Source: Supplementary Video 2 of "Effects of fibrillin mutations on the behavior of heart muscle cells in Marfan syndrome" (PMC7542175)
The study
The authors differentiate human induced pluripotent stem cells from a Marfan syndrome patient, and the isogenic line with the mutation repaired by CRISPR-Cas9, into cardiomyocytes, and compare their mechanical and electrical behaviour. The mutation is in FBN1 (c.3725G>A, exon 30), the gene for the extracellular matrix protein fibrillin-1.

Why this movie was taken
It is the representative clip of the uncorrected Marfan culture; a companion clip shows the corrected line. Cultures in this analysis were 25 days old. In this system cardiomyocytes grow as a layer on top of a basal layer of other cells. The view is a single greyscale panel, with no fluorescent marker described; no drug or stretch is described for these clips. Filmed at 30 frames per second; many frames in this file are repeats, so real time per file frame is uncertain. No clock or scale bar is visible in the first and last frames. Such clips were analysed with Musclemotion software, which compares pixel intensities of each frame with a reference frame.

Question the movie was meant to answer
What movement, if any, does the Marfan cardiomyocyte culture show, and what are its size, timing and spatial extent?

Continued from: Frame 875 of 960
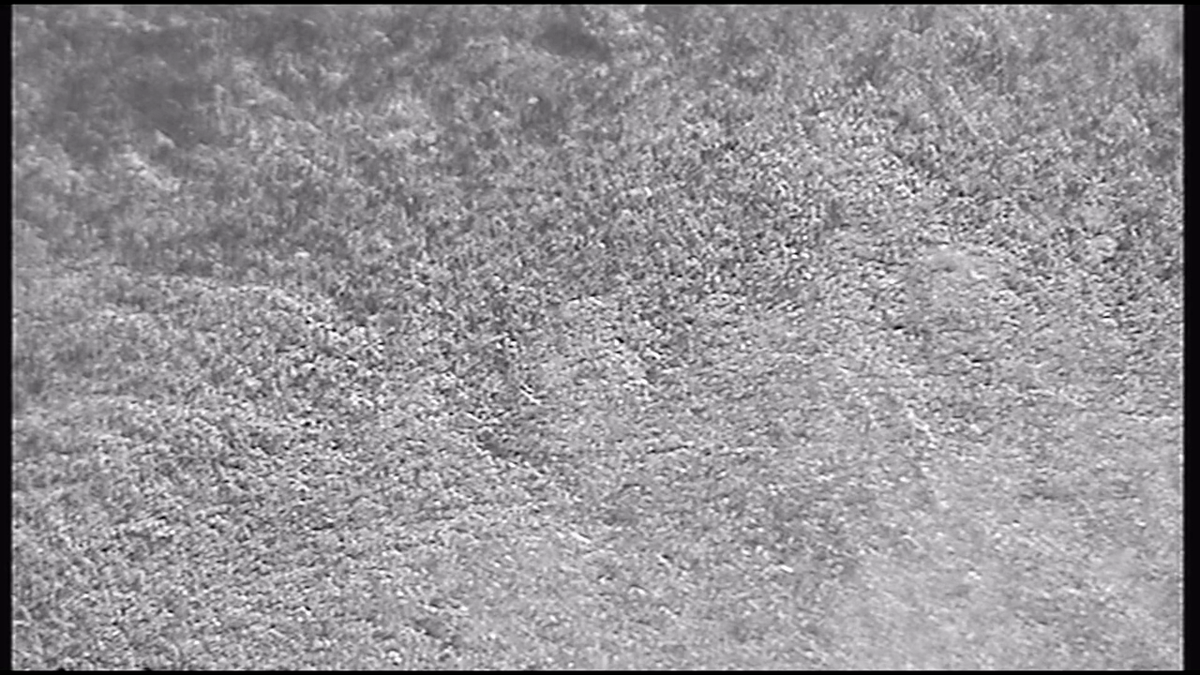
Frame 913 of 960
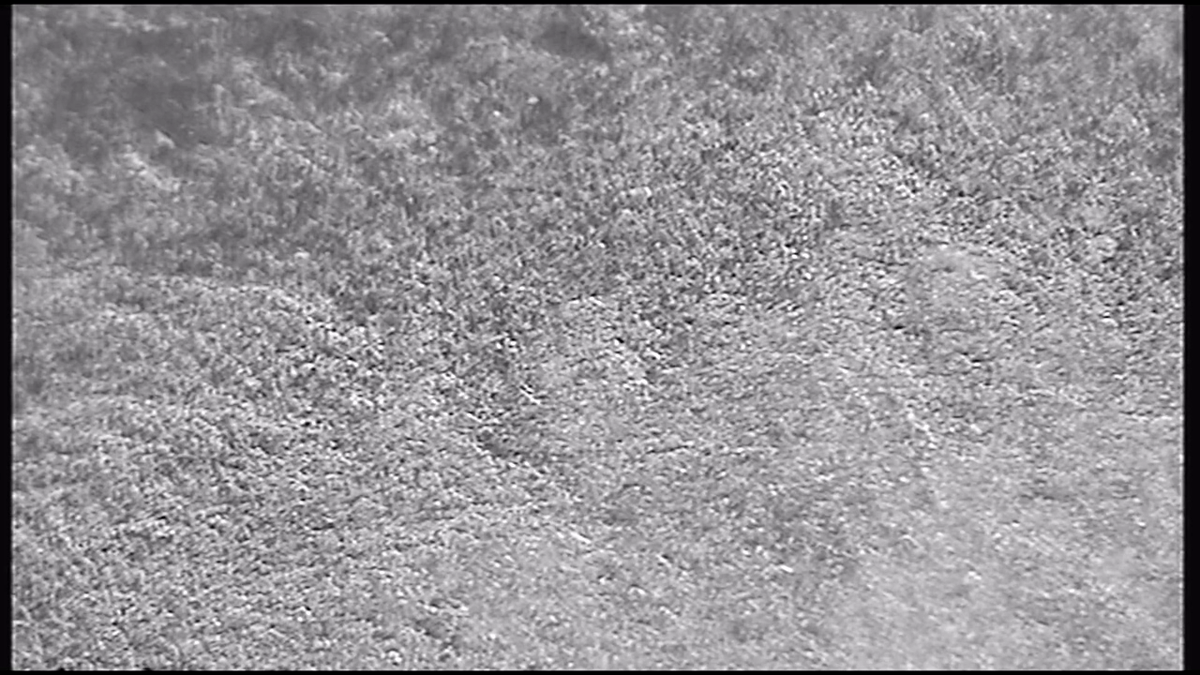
The cardiomyocytes beat once midway through this interval and are relaxed in the current frame. The far granular end and the middle of the layer swing first, at about frame 890, and the smooth patch, strand and smoother end follow by about a tenth of a second or less at the nominal rate. The patch is furthest displaced near frame 895, drawn toward the coarse cells above it by close to the usual amount, and most of the recoil is over by frame 903.

The beat follows the previous one by about 55 frames, continuing a rhythm that has varied by only a few per cent. The early pull toward the smoother end stays weak, confined mostly to that end, so the group there no longer gets far ahead of the rest. Shortening around the patch is preserved while movement at the smoother end is reduced by about a third. The change therefore looks like a rearrangement of timing across the sheet more than a uniform loss of strength. It is too early and too brief to connect with fibrillin-1.

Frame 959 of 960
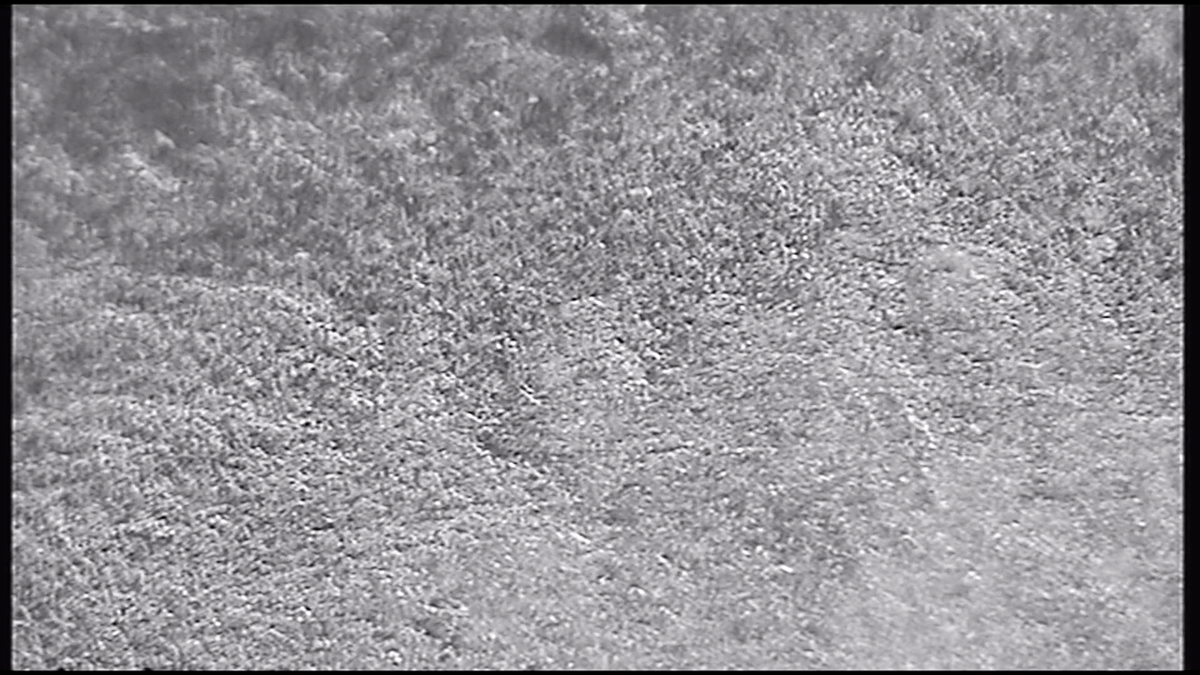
The cardiomyocytes beat once more late in this interval, after about a second of rest, and are almost fully relaxed in the current frame. The far granular end swings first, near frame 945, while the smooth patch and the smoother end have barely moved. The patch follows and is furthest displaced at about frames 949 to 951, when the granular end is already returning. The lead of about three frames, a tenth of a second at the nominal rate, is the largest in the clip.

The early pull toward the smoother end has all but disappeared, and movement there is less than half of what it was at the start. Around the patch the coarse cells still close in by more than four-fifths of the earlier distance. The pace has not changed: this beat comes 54 frames after the last. The sheet therefore keeps its rhythm while the order of contraction has gradually reversed, probably because the leading site has moved toward the granular end. The lower movement may reflect this loss of synchrony, weaker contraction, or both, and the role of fibrillin-1 cannot be read from one culture.

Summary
The Marfan cardiomyocytes beat spontaneously, with small movements and at a nearly constant pace. Eighteen beats occur, with furthest points from near frame 22 to near frame 949, 52 to 56 frames apart and about 54.5 on average. Until about frame 673 each beat has two steps: the layer is first drawn slowly toward its smoother end, then swings back further the other way and recoils to the same resting position. Probably, cells at or beyond the smoother end shorten first and stretch relaxed neighbours, which then contract and pull back. Coarse cells and the smooth patch draw together by about 2.5% at each beat, so this is real shortening and not image refresh. From the beat near frame 729 the order changes: the far granular end swings before the smoother end, by up to about three frames at the last beat, and the early pull fades from about 0.5 to less than 0.1 pixel. The pace does not change.

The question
The movie answers most of it. At the nominal 30 frames per second the interval is about 1.8 seconds, or 33 beats per minute; repeated frames in the file leave true times uncertain. Each beat is above half height for about 8 frames (0.27 seconds), and the return is slower than the swing. The movement reaches about a seven-hundredth of the field's width over most of the layer and about twice that at the smooth patch. It spreads over nearly the whole view; the darkest smooth corner hardly moves. No micrometre scale is given. The corrected clip, measured in the same way, beats a little more slowly (64 to 68 frames apart), moves about twice as far (about 3.1 against 1.6 pixels), shows almost no early pull, and moves nearly together, in an unchanging order. These are single clips of unstated magnification, so the differences cannot be assigned to FBN1, and displacement is not force.

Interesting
First, the order of contraction reverses while the rhythm continues. I am confident of the reversal and less so of its cause. A moved pacemaker site is likely, but contraction order need not match excitation order in such sheets (PMC7511828). Voltage or calcium imaging together with motion tracking would decide.

Second, part of the Marfan culture's smaller movement may come from poor synchrony, because early cells spend their shortening on stretching late ones. This is a guess: the late beats, with the largest lag, are also smaller, by about a quarter, with image sharpness unchanged, but falling contractility would look similar. Pacing both lines from one electrode would equalise the order; if the difference in movement remained, weaker cells or a stiffer anchorage would be more likely. Force measurements on deformable posts would then separate these.

Third, many small spots flicker across the layer without following the beats, drift, and become fewer through the clip. They are most likely loose particles jiggling above the cells and settling or drifting away. Washing the culture and refilming at higher magnification would test this.

